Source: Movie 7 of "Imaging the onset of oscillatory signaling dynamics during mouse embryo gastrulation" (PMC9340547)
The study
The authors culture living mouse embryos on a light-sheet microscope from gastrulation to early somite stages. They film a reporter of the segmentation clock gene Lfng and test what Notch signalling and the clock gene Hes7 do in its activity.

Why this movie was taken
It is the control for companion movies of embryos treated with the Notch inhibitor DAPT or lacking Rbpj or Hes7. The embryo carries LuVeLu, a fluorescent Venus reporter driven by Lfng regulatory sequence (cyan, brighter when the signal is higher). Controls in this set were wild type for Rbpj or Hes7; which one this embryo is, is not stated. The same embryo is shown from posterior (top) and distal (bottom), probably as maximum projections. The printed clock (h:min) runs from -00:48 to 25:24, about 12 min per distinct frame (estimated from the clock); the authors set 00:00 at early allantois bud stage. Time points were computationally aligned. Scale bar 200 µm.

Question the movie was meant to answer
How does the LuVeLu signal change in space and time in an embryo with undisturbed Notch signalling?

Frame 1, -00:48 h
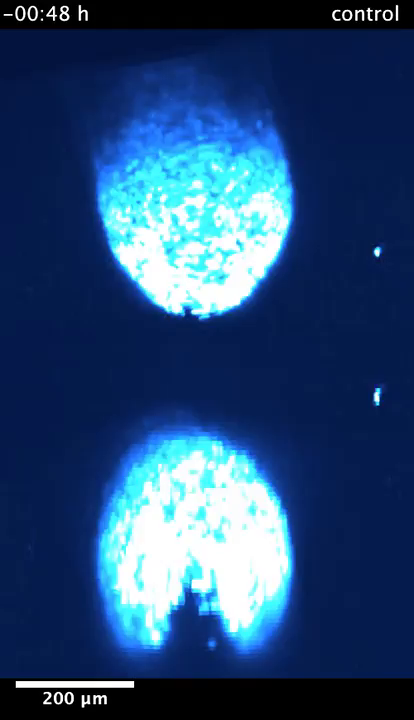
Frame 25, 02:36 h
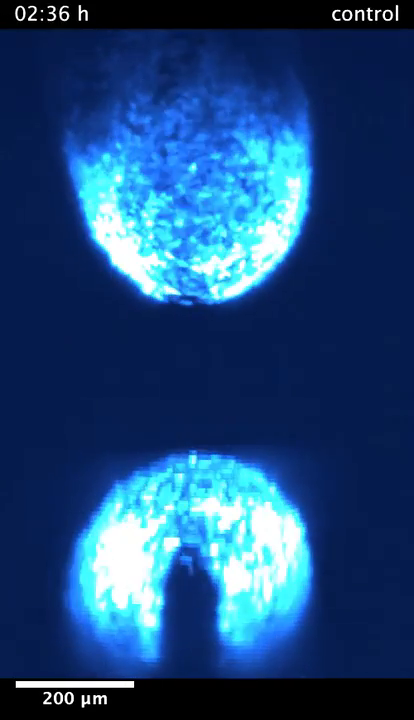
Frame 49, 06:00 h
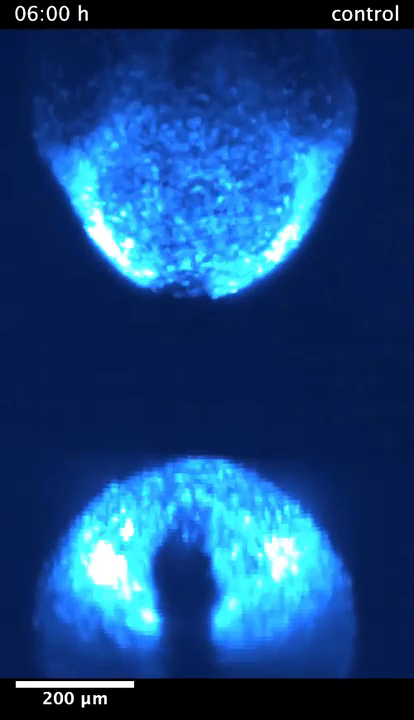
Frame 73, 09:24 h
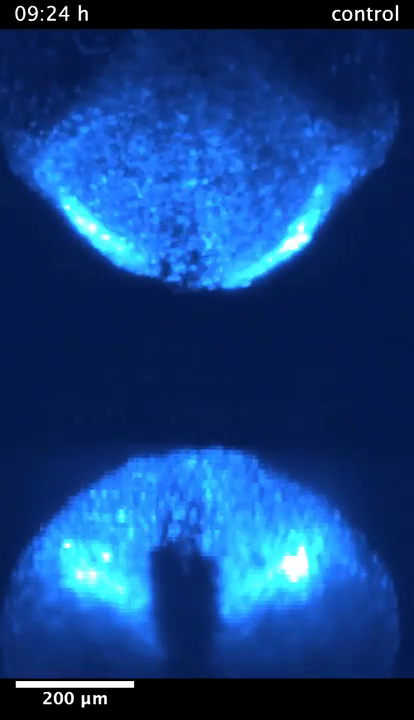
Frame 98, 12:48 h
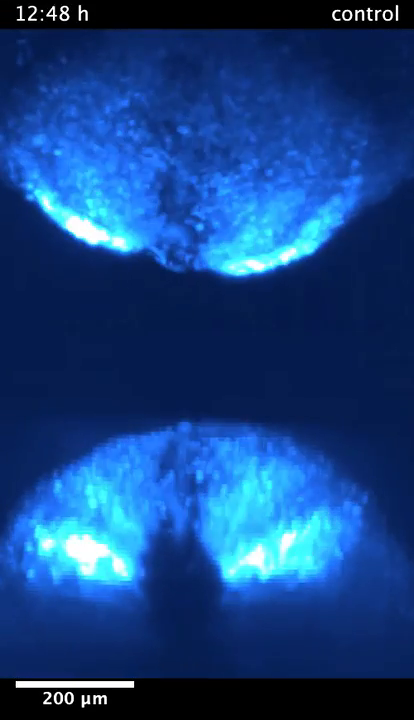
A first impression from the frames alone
Clock rises start under the decaying early pulse, already near the mature interval. Seen: the broad early Lfng domain falls from the streak outward, and both wings are still fading when the posterior mesoderm shows a faint rise near 05:24-05:48 (from the notes). Clearer rises follow near 07:48-08:12 and 10:00-10:24, while paired lateral patches of the early pulse persist. Intervals are about 2.2 h from the first measurable pair. Established: later clock bursts need Hes7 feedback. Inference: two Lfng drives may overlap, a transient Notch response and an oscillator that gains amplitude rather than changing period. The early pulse could instead be an unusually long first cycle.

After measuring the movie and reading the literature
Mouse clock waves start on a fading pulse
In this control mouse embryo the segmentation-clock reporter begins to rise and fall about every 2.15 hours while a large early burst of the same reporter is still fading, which the authors already report and draw.

During mouse gastrulation the mesoderm switches on Lfng in one broad pulse and later in repeated waves. The reader proposed that the waves begin while the pulse is still fading, already near their later interval.

What could not be tested comes first. Whether one cell carries both the pulse and the oscillation needs single-cell tracks, which projected video does not allow. The idea of an extra, earlier cycle was tested in a second control and was not found.

The observation itself holds in this embryo. Posterior mesoderm brightens at about 5.6, 7.8, 10.0, 12.2 and 14.4 h, with a spectral period of 2.13 h. The first three rises are local maxima in all six posterior regions measured, on both sides of the streak. Extraembryonic tissue does not follow them, and the wings mostly decline over the same hours. The first rise is small.

Among embryos expected to oscillate with a usable onset, three of four show the overlap: this one, the control in Movie 5 and the Rbpj null. The DAPT embryo shows weaker bumps without a clean period. The one Hes7-null movie has the pulse but lacks regular rises, with power at 2.2 h of 0.031 against 1.17 here. It does show faint shoulders, so a faint bump alone is not evidence of a clock.

The interpretation holds in part. Two separable components fit the authors' genetics: a pulse without Hes7 and waves that need it (6/6). The pulse as a Notch response does not fit, because it survives DAPT and loss of Rbpj (5/5). Steady amplitude growth does not fit either: relative amplitude rises for two cycles, then falls. A near-constant interval does fit.

The paper already contains this. Fig. 3B,C plots the control profile with peaks near 5.3, 7.5 and 9.7 h on the falling pulse. Fig. 4E draws the first wave on the pulse's falling shoulder, and Fig. S4 gives the intervals.

One small thing is left: a shoulder near 3.3 h, visible in Fig. 3B and not discussed in the text read. It lies on the extrapolated grid, but the slope never turns positive in this embryo and Movie 5 shows no equivalent, though partial saturation limits that test. I give an uncounted early cycle 0.15. The nearest paper opened is the source paper; searches found nothing closer.

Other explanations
1) The pulse is a long first cycle of the same oscillator, 0.12. Against: it persists without Hes7; the pulse peak is off the 2.15 h grid here (5.6/2.15 = 2.6 cycles). For: the published 267 min gap is about two proximal periods of 133 min, which one embryo cannot settle. 2) Global brightness, focus or culture artefact, under 0.03. Against: flat background, uncorrelated extraembryonic tissue and wings. The two views share one dataset, so their agreement is not independent. 3) Detrending sidelobe, under 0.03 for 5.6 h onward: raw maxima are present and a synthetic decay gives no later peak. 4) Uneven pulse decay or cell flow through the region: about 0.07 for the main rises (cells about tenfold slower than waves, paper), but the more likely reading of the 3.3 h shoulder.

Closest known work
Nearest: PMC9340547, opened (the source paper): same experiment and same conclusion. What is left as new is only the undiscussed shoulder near 3 h, which did not repeat in the one other control tested. PMC11025740, passages opened: chick hairy1 is dynamic before somites and clearly oscillatory as first somites form; fixed half-embryo explants, no broad preceding pulse in the passages read. PMC5869006, passages opened: Hes7 oscillations arise in mouse ES-derived PSM tissue, average period 167 min; in vitro. Jouve 2002 (chick) and Riedel-Kruse 2007 (zebrafish) are known only as cited in opened text.

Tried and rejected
Repeated frames removed. Saturation, global brightness, drift (fixed and scaled regions agree) and detrending artefacts checked. The hidden-cycle idea was tested in Movie 5 and not found. Movie 3 was rejected for onset because of saturation and a brightness step near 24 h. DAPT spectral period not usable because of residual trend. Late frames after 19.2 h not used. No single-cell tracking.

